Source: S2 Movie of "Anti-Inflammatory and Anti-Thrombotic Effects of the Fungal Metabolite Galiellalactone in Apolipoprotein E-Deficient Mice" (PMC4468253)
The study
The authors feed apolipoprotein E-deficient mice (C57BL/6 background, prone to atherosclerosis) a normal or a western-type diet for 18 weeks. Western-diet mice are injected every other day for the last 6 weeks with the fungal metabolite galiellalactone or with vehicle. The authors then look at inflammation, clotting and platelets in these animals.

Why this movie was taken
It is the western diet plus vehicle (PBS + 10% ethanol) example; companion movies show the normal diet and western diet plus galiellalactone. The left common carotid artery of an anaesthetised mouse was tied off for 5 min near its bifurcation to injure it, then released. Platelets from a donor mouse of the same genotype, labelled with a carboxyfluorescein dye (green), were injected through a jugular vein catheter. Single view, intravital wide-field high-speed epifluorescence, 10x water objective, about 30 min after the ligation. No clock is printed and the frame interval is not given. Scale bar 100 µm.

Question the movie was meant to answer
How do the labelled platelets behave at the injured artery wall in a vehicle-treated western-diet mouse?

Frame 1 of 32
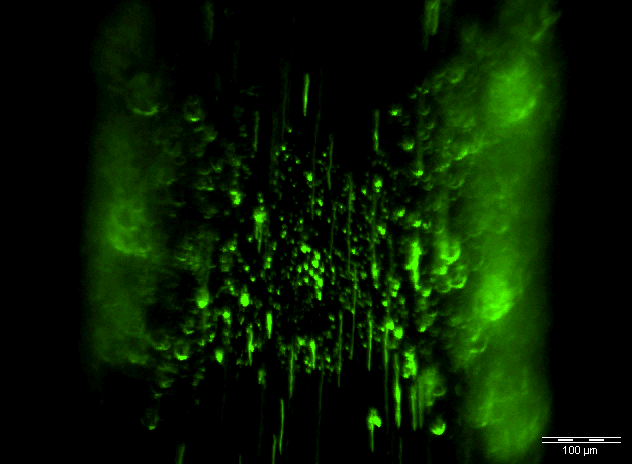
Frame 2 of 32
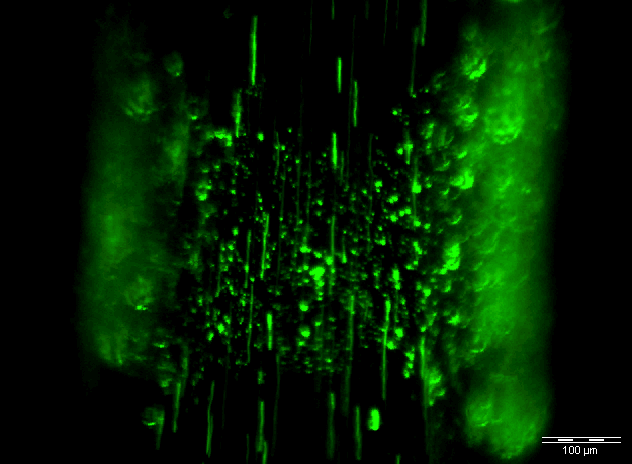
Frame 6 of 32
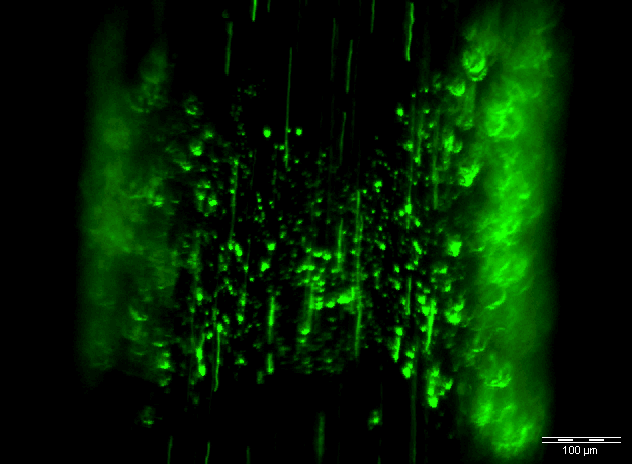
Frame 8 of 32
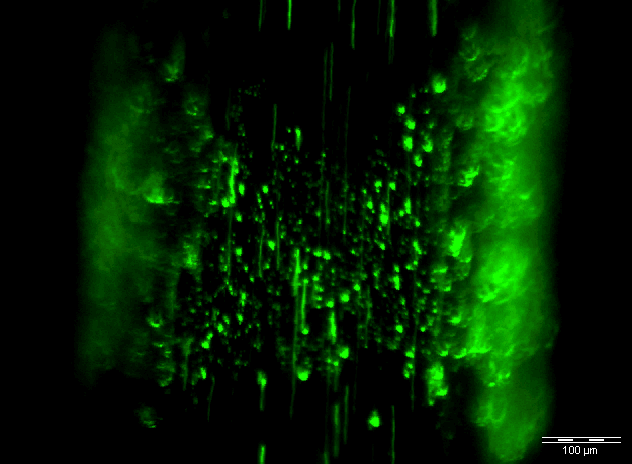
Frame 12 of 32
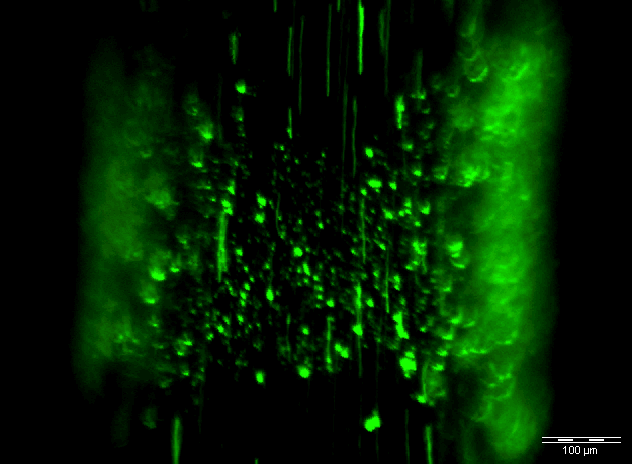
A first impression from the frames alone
Newly caught clumps slip a few micrometres along the vessel, then stop. In the earlier tracking, lasting new clumps moved about 3 µm (median) in their first frames. Nineteen of 26 clearly moved the same way, while 157 established spots showed no net shift. Frames 24-32 show examples that creep and then hold. Translocation on GPIb-von Willebrand factor bonds followed by integrin arrest is known from other work. Rolling platelet-coated leukocytes, or a clump stretching downstream, would also fit.

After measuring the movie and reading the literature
New platelet clumps slide briefly, then mostly hold
About half of the bright platelet spots that landed on the injured artery wall in this movie (29 of 59) then slid by more than a micrometre in one and the same direction along the vessel, and most of the clear sliders that could be followed then held still, while spots already attached showed no net slide.

A platelet caught at an injured artery wall is first held by short-lived bonds and only then by lasting ones, so it may slide before it stops. The first reader reported such a slide. I tracked it.

Three things are missing at the outset: no receptor was blocked, the frame interval is unknown, and flow direction in this movie stayed undecided in four tests.

The slide is there, but smaller and less uniform than reported. Of 59 lasting new clumps, 29 moved up the image by more than 1 µm, 13 moved down and 17 stayed; the median is 0.87 µm, not 3. Larger shifts are one-sided, 24 up and 5 down above 2.5 µm, where established spots give 4 and 8 of 86. Wall drift runs the other way. The same clumps measured later do not shift on average (28 clumps, paired p = 0.04). Part of the slip is arrival blur or compaction: without the arrival frame the mean falls from 1.79 to 0.78 µm, and clumps shorten slightly. Still, both edges moved in 25 of 29 movers, so most slide as a whole. Of 13 clear sliders that could be followed, 8 held, 4 went on and 1 jumped back.

The two companion movies, sparser and safer to track, show the same direction: 8 of 10 up and none down with normal diet, 14 of 22 up and one down with galiellalactone. In the normal-diet movie established spots also lean slightly up, and the result without the arrival frame is not significant. The slide is thus not special to the vehicle-treated western-diet mouse.

The likeliest reading is downstream sliding on reversible bonds, then arrest. Few events in the galiellalactone movie suggest that up is downstream (5 precursors against 0; 5 hops against 0). GPIb-von Willebrand factor bonds followed by integrins are established elsewhere and untested here. A clump swinging to the end of its tether, or a leukocyte carrying platelets, would look alike.

The paper counts only cells still for 20 s and plots cells per mm²; it does not report sliding. Slow surface translocation of platelets in the carotid of this mouse strain was already defined and counted without injury. What is left is a per-clump slide and hold in the ligation model: a new case of a familiar event. Whether clumps hold sooner on a crowded wall is a weak lead, with evidence on both sides and one mouse per condition.

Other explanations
Wall drift or pulsation: against, since drift runs the other way and established neighbours show no net shift; under 3%.
Blur or streak in the arrival frame: contributes, since mean slip falls from 1.79 to 0.78 µm without it, but does not explain all; about 7% as the whole cause.
Stretching downstream: against, since leading edge alone moved in 1 of 29 (3 of 23 without the arrival frame) and clumps shorten; about 3%.
Compaction with a fixed leading edge: trailing edge alone in 3 of 29, and the shortening supports some part; as the main cause about 7%.
Mislinking: likely source of many of the 13 downward cases and the 6.5 µm jump; cannot easily give the one-way bias in the sparse movies; under 5%.
Swing to the end of a tether: moves both edges and holds; not separable, about 15%.
Rolling platelet-coated leukocytes: not excluded; apparent size 7-9 µm in all movies, with no relation of slip to size (rho 0.02); only platelets were labelled; about 10-15% for a sizeable share.

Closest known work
Nearest: PMC3264598 (passages opened): apoE-/- common carotid intravital microscopy; defines rolling as initial contact then slow surface translocation, counts rolling, transient and firm platelets. Same vessel, genotype and class of behaviour; differs in having no ligation injury and, in the passages read, no per-object slip length or slip-to-hold record. That record is all that is left as new here.
PMC4284388 (opened): review of tethering and translocation on VWF-GPIb, then firm adhesion by integrins and collagen receptors.
PMC3665258 (opened): rolling platelets in mouse arterioles, counted by velocity.
PMC8622445 and PMC3720811 (opened): carotid ligation with labelled platelets; passages read give counts or thrombus size.
PMC11083691 (opened): review of platelet rolling on VWF in models and in vitro. The classic primary carotid and VWF papers were not opened, so absence from print is not shown.

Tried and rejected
Small-spot tracker: near-null in the main movie (0->3 about 0.36 µm up in new, 0.35 in established). A check failed; rerun as a check (82 clumps, 34 up, 18 down at first step). In a check the first step is not different in the galiellalactone movie (p = 0.88) and normal diet (p = 0.17); later steps and the four-frame shift are (p = 5e-6 and 0.049). Frame-to-frame registration missed the slow drift and was not used. Aged clumps (8->12): no shift in main (n = 14, 1 up, 1 down by >2.5 µm), but 3 of 12 still move up with galiellalactone. Early-late pairing with galiellalactone is not significant (n = 15, p = 0.19). Slip against size: none. Flow direction in the main movie: undecided by four tests.

